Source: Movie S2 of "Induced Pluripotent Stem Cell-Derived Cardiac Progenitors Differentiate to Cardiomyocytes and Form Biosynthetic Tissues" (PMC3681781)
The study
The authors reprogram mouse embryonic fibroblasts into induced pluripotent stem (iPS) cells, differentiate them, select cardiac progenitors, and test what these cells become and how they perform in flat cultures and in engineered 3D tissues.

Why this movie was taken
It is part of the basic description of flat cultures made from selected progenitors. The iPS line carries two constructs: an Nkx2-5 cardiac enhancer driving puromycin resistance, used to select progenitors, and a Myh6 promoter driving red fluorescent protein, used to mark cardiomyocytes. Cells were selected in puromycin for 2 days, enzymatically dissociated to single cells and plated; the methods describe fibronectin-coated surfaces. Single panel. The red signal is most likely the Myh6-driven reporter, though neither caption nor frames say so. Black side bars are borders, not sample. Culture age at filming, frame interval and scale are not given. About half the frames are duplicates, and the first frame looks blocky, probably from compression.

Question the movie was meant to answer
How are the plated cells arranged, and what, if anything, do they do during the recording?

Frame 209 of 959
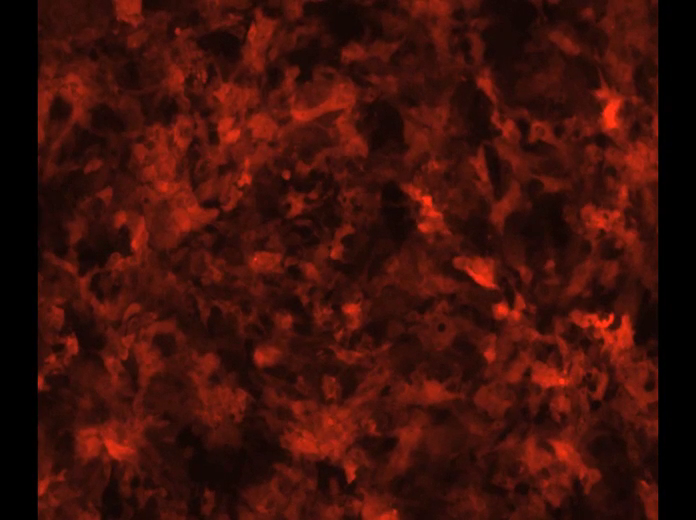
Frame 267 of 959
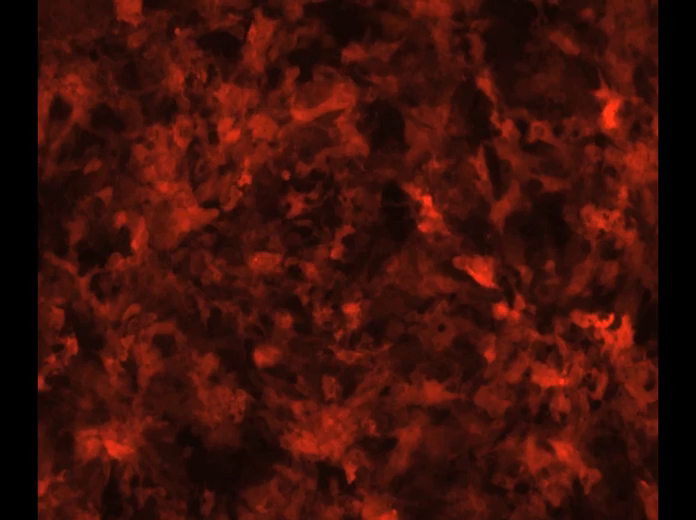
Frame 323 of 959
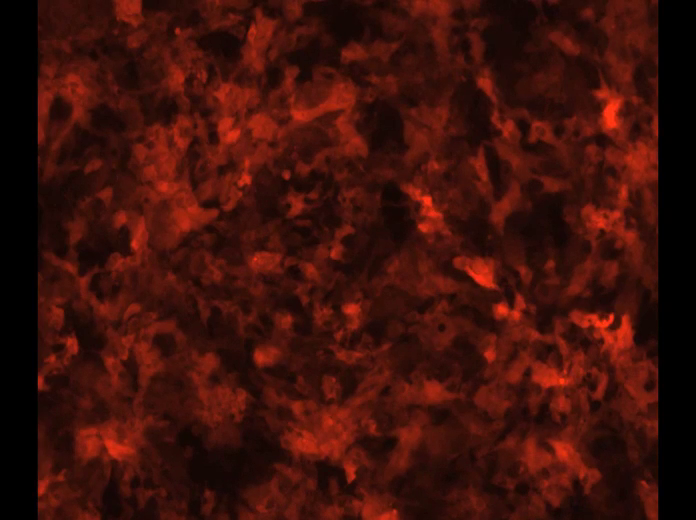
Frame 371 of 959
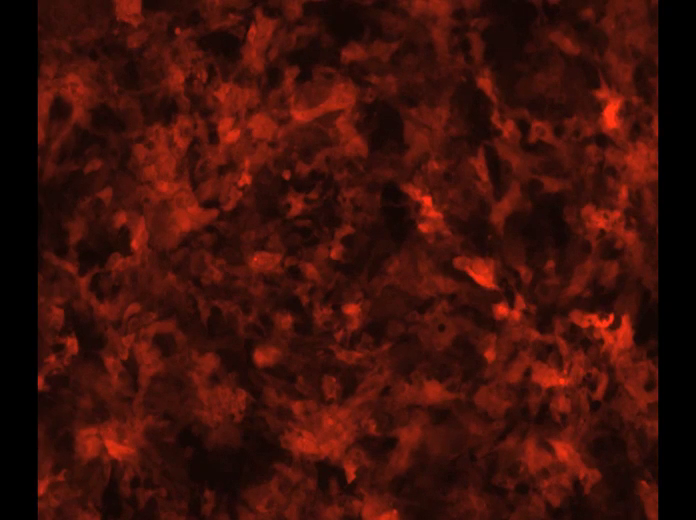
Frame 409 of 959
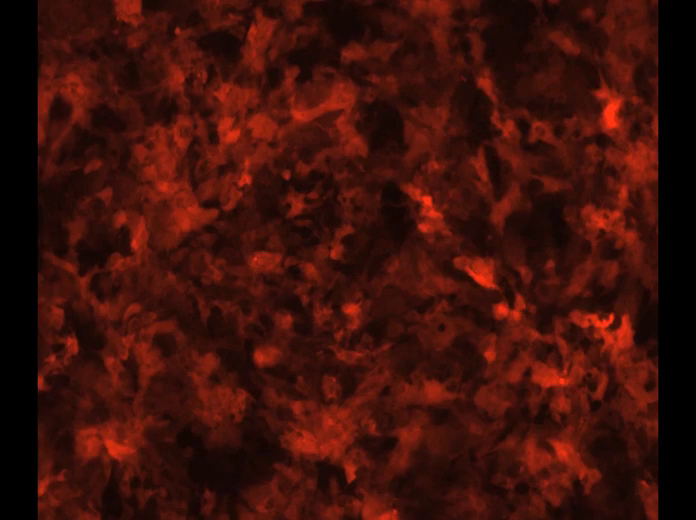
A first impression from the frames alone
The whole layer falls silent for about three cycles, then resumes the same beat. The kymograph shows regular beats up to about frame 263, none for about 110 frames, then beats again to the end. Earlier notes found no motion above about a twentieth of a beat in any region, so no group kept an independent rhythm. Shape, attachment and movement direction are the same afterwards. Shared silence fits a common trigger that either stopped or failed to enter the field. The pre-pause beats (about 10 to 263) average about 36 frames apart. Carrying that interval forward puts the third following beat near frame 371, and the observed beat is near 373. That match favours two impulses blocked on the way in, but it is one event and sampling is about four frames. Excited cells failing to contract, a transient effect of excitation light, or an edit in the recording also remain possible.

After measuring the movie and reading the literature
A beating heart-cell sheet pauses, then resumes
Once in one recording, a sheet of lab-grown mouse heart cells that had been beating steadily stayed still for about three beats, loosened further than it does between ordinary beats, and then resumed the same beat; pauses like this are already reported in similar cultures.

The cause of this pause cannot be tested here: only motion was filmed, the pacemaking site is not identified, and there is 1 event. The pause itself is secure. Of 24 intervals between beats, 23 last 28-38 frames and one, from frame 263 to 373, lasts 110. No tile of 35 shows a beat above a tenth of normal size in the gap, and the whole-field limit is about 2-5% of a beat.

The strongest evidence that this is tissue and not file editing is what happens inside the gap. Ordinary beats cut relaxation short. In the pause the layer goes on relaxing, and by the end its resting level is 13% of a beat below the usual one, the lowest before any of 24 beats. It then climbs back over about three beats (-0.13, -0.08, -0.04, -0.02). This was measured with a template made only from later beats; my first version took its zero from inside the pause and was partly circular. Bleaching continues, and the frames are neither frozen nor copied. S4 shows what held images look like.

When beating returns, the contraction pattern matches that of any other beat. Its size is the largest of eight, but by only about 1%, so it is not evidence of strengthening. The flanking cycles are 38, 38 and then 38, 34 frames, so there is no slowing and no slow restart.

The likely explanation is that the drive reaching this field failed for a while. Either the pacemaking site lapsed or its impulses were blocked. The first reader favoured block because the gap is near three cycles. That support fails: the ratio is 2.89, 3.01 or 3.18 depending on the interval used, and 52% of gaps in the relevant range would match some multiple. The unchanged cycle is compatible with block and counts mildly against a lapse, but does not decide. Light as a trigger is not excluded.

None of five other movies opened shows a secure pause, and none is a second recording of this culture. In the passages read, the paper describes synchronous contraction and does not mention a stop; the figures opened plot no rhythm.

Pauses are already counted in untreated rat monolayers (PMC4452796) and seen in mouse cultures (PMC9541716). What remains is one clean example in a different cell source, and a caution that a sheet described as beating synchronously can also stop.

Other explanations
Conduction or exit block with a pacemaker still firing (about 0.35): for, all-or-none loss and unchanged cycle; against, single event, non-diagnostic timing, source not seen. Partly captured upstrokes repeat one pattern, stronger at upper right (8 upstrokes, correlations 0.85-0.98), but mechanics and arrival order are not separable.
Pacemaker lapse (about 0.5): for, pauses are known in such cultures; against, no slowing either side.
Excited but not contracting (about 0.04): against, full size to none to full size, no weak beat. Not excluded without voltage.
Light as the cause (about 0.05; also possible as a trigger of either main reading): against simple accumulation, 16 further intervals without a pause under continuing light.
Edit, freeze or stall (about 0.02): against, progressive relaxation to a level not otherwise reached, then stepwise return, bleaching and novel frames. Original timestamps were not available.
Focus or stage change (under 0.01): same pattern and position afterwards.

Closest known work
Nearest, PMC4452796 (opened by keyword): neonatal rat cardiomyocyte monolayers filmed in 30 s clips; pauses defined as no contraction for over 3 s; at least one pause in 0.10 of samples on glass, 0.24 and 0.05 on two PDMS substrates. Same: video of untreated cultures with pauses. Differs: primary rat cells; absolute threshold. This movie has no time scale; at the paper's 1-2 Hz the gap would be roughly 1.6-3.1 s, so it might not meet that threshold.
PMC9541716 (opened by keyword): murine cardiomyocyte cultures on electrode arrays, irregular intervals with longer pauses, one of 6.07 s. Same: mouse, isolated long pause. Differs: fetal/neonatal cells, electrical record, irregular background.
PMC5877903 (opened): model of mixed pacemaker and quiescent sheets; background. PMC10915086 (opened): no match for pause words. PMC6773847 (not opened): beat rate variability in human stem cell cardiomyocytes.
Left as new: one example in a mouse iPS-derived progenitor sheet, with the resting level falling in the pause and returning over about three beats. That last point was not searched for in print.

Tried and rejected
Freeze, loop or splice. Hidden small beats (none; limit 0.02-0.05 whole field, 0.1 per tile). Rest potentiation (largest of 8 by about 1%). Three-cycle timing as evidence for block (52% of gaps would match). Trigger location from partial upstrokes. S4 pauses as a repeat (at least two look like held images). My own first relaxation measure, with a zero taken inside the pause, replaced by a check. A separate slow-relaxation template was noisy (ordinary resting levels -0.35 to 0.41), but also put the pause end lowest (-0.63). A check gave no output and a check failed; rerun as checks.

